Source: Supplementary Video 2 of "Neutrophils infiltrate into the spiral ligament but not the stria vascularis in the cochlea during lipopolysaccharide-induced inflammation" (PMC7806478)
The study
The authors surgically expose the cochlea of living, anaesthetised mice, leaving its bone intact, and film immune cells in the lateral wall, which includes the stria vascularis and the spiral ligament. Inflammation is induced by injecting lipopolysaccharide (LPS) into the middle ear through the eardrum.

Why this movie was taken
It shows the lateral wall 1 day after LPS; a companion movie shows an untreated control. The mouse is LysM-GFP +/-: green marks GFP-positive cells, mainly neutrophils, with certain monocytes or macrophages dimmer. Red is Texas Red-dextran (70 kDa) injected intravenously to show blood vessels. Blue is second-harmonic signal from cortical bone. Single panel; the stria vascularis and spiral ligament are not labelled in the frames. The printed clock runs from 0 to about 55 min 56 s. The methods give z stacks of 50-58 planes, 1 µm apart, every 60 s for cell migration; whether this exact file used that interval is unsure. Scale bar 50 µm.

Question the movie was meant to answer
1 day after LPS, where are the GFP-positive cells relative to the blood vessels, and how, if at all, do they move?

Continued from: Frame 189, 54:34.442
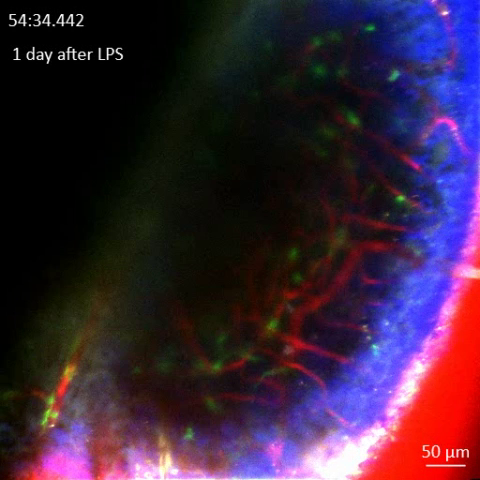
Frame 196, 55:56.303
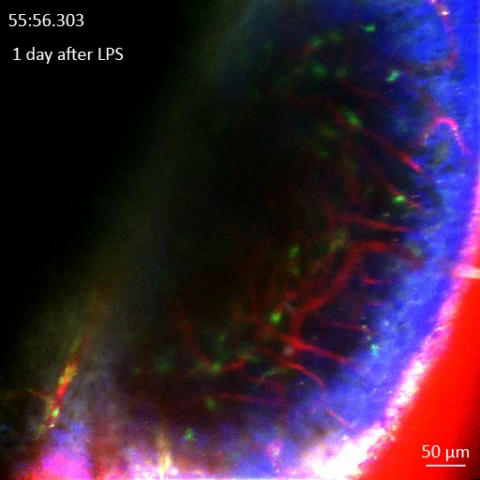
The probable neutrophils are still crawling as the movie ends, with no sign of settling. On the slender vessel, the reversed LysM-GFP cell continues about 10 µm up the vessel, roughly 7 µm/min, and changes from a diffuse outline to a bright, compact body, either rounding up or rising into focus. Beyond the vessel's bend, the lower of the two upper cells shifts about 10 µm along the fine path toward its nearly stationary partner and dims. Nearby fine vessels dim too, so depth may contribute.

On the isolated vessel, the lobed profile at the visible end shrinks to a small spot overlapping dextran, so much of the cell, or one of two cells, has retracted or left the imaged depth. The follower lengthens toward it.

Over 56 minutes, motile GFP-positive cells kept mainly to vessels, crawling, pausing and reversing at about 3-20 µm/min, several in turn along the same routes, while others near bone held position. This fits active perivascular or intraluminal patrolling one day after LPS. No vessel released an obvious plume, although dextran signal rose slowly along the bone and around the isolated vessel; this movie does not show which side of the endothelium the cells occupy.

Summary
The lateral wall's capillaries support ion pumping behind a normally tight blood-labyrinth barrier. LPS probably makes their endothelium adhesive through locally produced cytokines and chemokines. One day later, LysM-GFP cells were already scattered beside and over dextran-filled vessels at 00:00. Compact cells, probably neutrophils, crawled along a slender vessel beside the wide one, in file at 10:54-21:49. Some then stalled near its lower junction or turned back; a held pair there parted by 47:45, and two cells later left along one fine path beyond the vessel's bend (49:06-55:56). On the wide vessel, three cells in turn crept from the bend to the junction (09:33-19:06, 27:17-39:33, 40:55-50:28), while two others stopped briefly (23:11-24:33, 38:12) without accumulating. At an isolated vessel, cells arrived from 17:44 along a fine side branch, and later from its deep stretch (46:23), and moved both ways. Other cells, including several near bone, changed shape but stayed; these may be macrophages or firmly held neutrophils. The vessels stayed filled, although some segments dimmed, probably with focus.

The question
The movie answers this partly. Most tracked GFP-positive cells lay on or beside vessels, while others held position near bone or between vessels (00:00, 19:06, 55:56). The motile ones crawled mainly along vessels at about 3-20 µm/min, pausing and reversing; others scarcely travelled. Opposite courses argue against drift or passive flow. A gap in the blood tracer would mark a cell inside the lumen (PMC5742122), but dextran did not dim beneath the cells (32:44-38:12, 50:28), so the side of the endothelium is unresolved; signal from other depths could hide a gap. Cell identity rests on shape and brightness, and some tracks are ambiguous. In the untreated companion movie a similar number of GFP-positive profiles showed few or no sustained long tracks, which fits a response to LPS, but this compares one movie of each kind.

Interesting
1. Cells reuse routes: the side branch of the isolated vessel (17:44, 28:39, 32:44, 36:50), the wide vessel's bend to junction, and a fine path beside the slender vessel, used inward (00:00-06:49) and outward (49:06-55:56). These may offer locally high chemokine or adhesion molecules, or simply be the open channels. Repeated use is fairly certain, the cause unknown. Faster three-dimensional imaging with ICAM-1 labelling, then blocking Mac-1 or CXCR2, would test this.

2. Bright cells stall, part and reverse, whereas two dim ones crept steadily one way up the slender vessel at about 3-5 µm/min (19:06-27:17, 28:39-50:28). The dim ones could be monocytes, which patrol vessels in other tissues at about 7-17 µm/min (PMC5742122), or neutrophils seen at depth. The motion is fairly certain, the identity a guess. Ly6G and CX3CR1 labels, with flow measurements, could separate these.

3. Dextran signal strengthens outside the bone, along its edge and around the isolated vessel between 05:00 and 55:56, while some inner vessels dim. The untreated companion movie shows the same brightening outside the bone within its first quarter hour, so surgery, pooled tracer, focus or display is likelier there than LPS. Middle-ear LPS does make strial capillaries leak by 48 hours (PMC4376743), so a smaller inflammatory leak is not excluded. Fixed-gain imaging of LPS, untreated and sham-injected mice would test it.

